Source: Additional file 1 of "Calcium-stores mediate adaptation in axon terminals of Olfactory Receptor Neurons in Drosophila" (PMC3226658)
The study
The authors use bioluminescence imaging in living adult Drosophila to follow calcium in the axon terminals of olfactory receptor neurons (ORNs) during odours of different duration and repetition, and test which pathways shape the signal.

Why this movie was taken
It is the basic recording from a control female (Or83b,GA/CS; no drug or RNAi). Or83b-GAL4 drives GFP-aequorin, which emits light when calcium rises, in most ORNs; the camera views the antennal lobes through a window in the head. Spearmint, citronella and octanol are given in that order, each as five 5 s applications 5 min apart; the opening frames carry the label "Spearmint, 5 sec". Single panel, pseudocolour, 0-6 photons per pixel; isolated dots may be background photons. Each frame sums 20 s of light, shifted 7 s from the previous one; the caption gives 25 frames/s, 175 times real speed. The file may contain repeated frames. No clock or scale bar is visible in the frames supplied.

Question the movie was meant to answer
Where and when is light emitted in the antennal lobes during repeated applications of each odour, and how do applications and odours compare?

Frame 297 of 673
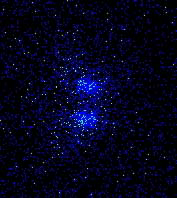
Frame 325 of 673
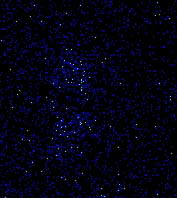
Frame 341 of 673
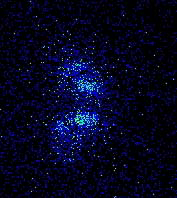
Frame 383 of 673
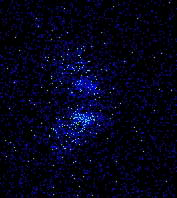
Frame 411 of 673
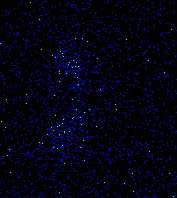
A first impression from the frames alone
Repetition weakens the strong citronella cores but largely spares the lateral patches. The first response is dominated by two saturating cores (frame 255 shows its rise). By frames 341-345 the lateral patches rival them, and they are still clear in frame 383. The notes measured cores falling to about a fifth while lateral patches kept most of their light. The odour map is therefore reshaped by repetition rather than scaled down. Inference: depression may grow with activity or calcium load, act by glomerulus, or include loss of inhibition from the cores onto lateral terminals. Aequorin use is also greatest where light is greatest. In the first response, light scattered from the cores may add to the lateral signal, which would complicate the comparison.

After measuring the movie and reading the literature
Repeated smell dims brightest brain spots the most
In one fly given citronella five times, the two brightest calcium spots in its smell centre fell to about a tenth of their first light, while fainter patches beside them kept a third to a half, but why is not settled.

What could not be run comes first. There is one fly, one odour order and no second movie, so a citronella series in a naive fly, a reversed order, a dose series and a non-consumed indicator are all missing. The test I could run for a general rule, that brighter sites lose more, failed on split halves of the pixels in all three odours. With counts pooled it appears clearly only in citronella.

What is seen: in 2 of 2 lobes the medial citronella cores fall to about 10% of their first integrated light by applications 4-5, while lateral patches fall to about 48%, or about 15% against 60% at the peak. My lateral regions were drawn on late frames, which flatters them. Regions placed on the spearmint spots keep 49% and 35%, and a blind grid over those spots gives 37%, against 11% for the brightest core tiles. The contrast is therefore real in this fly, but 'largely spared' is too strong. Clipping hides core loss. At equal core brightness the second response has three times as many bright lateral pixels as the decay of the first, so the display scale is not the cause. Scattered core light inflates the first lateral signal; correcting it would raise retention, by an amount that cannot be fixed.

What is untested is the cause. Drive-dependent depression is favoured by same-site comparisons: spearmint and octanol spots lose most under the odour that drives them strongly. Several weakly driven regions nevertheless lose two thirds or more. History fits equally well: the lateral patches overlap the spearmint spots, which had just adapted, and recovery needs at least 15 min. In citronella, earlier spearmint light predicts retention and drive adds nothing beyond it, although earlier light also marks where real terminals lie. Both may act. Intracellular stores, GABA and glomerular identity are not tested by the movie. Probe consumption is made unlikely by KCl and recovery data from other flies.

The paper's control figures (Figs 1-3, Additional files 2-3) report whole-region adaptation and first-application maps only. The nearest study found uniform habituation across mouse glomeruli; fly ORN terminals imaged with GCaMP kept a stable map for 2 min. What is left as new is a changed presynaptic map in one fly, with odour order as an open confound.

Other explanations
(B) Prior adaptation by spearmint, about 35%. Spearmint came first, and its spots overlap the lateral patches (about 76,63 against 78,64) and had fallen to 10-14%. Recovery takes at least 15 min; the inter-odour gap is not given. The patches may have started near their floor while cores were fresh. For: in citronella, earlier spearmint light predicts retention (rho 0.56, p 1e-5) and drive adds nothing once it is included (partial -0.04 against 0.56). At matched drive retention is 0.37 over strong, 0.31 over medium and 0.18 over little earlier spearmint light. Against: earlier light also marks where real terminals are rather than core scatter, so the correlation is confounded. Tiles with little earlier light on the patch side kept 0.26 [0.12-0.44], on the far side 0.11 [0.05-0.16]. The naive octanol sites kept about half under spearmint, but the grid gave 0.31 there on the same side.
(C) Glomerulus identity, about 15%. Or22a/DM2 terminals fall to about 10%, whole region to about 35% with citronella (Fig 2H).
(D) Local aequorin consumption, about 8%. Against: large KCl response after five odours, recovery, more light in 2 min odours. Those are other flies and not site-resolved.
(E) Core scatter as the whole effect, about 5%. It inflates the FIRST lateral signal, so correcting it raises lateral retention; it cannot create the contrast but stops its size being fixed.
(F) Disinhibition of lateral terminals, about 2%. Mirror-corrected peak rises in the upper lobe (0.38 to 0.63) but not in the lower (0.70 to 0.48).
Aequorin's power law exaggerates losses but would not make equal calcium losses unequal.
NOT RUNNABLE here: randomised or reversed odour order, citronella in a naive fly, dose series, a non-consumed indicator, a second fly.

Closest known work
Nearest: PMC4585128 (mouse bulb habituation 2015, passage opened). It asked whether strong and weak glomeruli habituate equally and found uniform loss with the relative map kept. Same question; different animal, indicator and protocol (one 30 s odour), opposite result.
PMC6581506 (Martelli and Fiala 2019, passages opened): same fly terminals with GCaMP over 2 min; almost no ORN adaptation (-0.06) and a stable ORN map, proportional scaling in PNs. Differs in indicator, odour dose and timescale.
PMC3226658 (source, opened): same movie, whole-ROI adaptation only.
PMC1803028 (passages opened): aequorin in fly brain, no repeated odour maps.
PMC4994068, PMC4831330: search listings only. Ten searches used; the group's 2010 companion paper was not found.
Left as new: only that in one fly the presynaptic citronella map changes shape over five applications, possibly because of the preceding odour.

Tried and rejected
Palette colour fit: unphysical, dropped. Glow-uncorrected pixel correlation, rho -0.82: withdrawn, biased. General drive rule by split-half tiles: failed, and with pooled counts shows a clear trend only in citronella. Tiles of a check have few counts and bias weak sites low, hence the pooled repeat. Clipping and palette nonlinearity as cause: rejected by matched core brightness. Drift: at most about 3 px. Lateral growth by disinhibition: one lobe only. Late-frame choice of lateral regions: found to favour retention, so a blind grid and spearmint-placed regions were added.

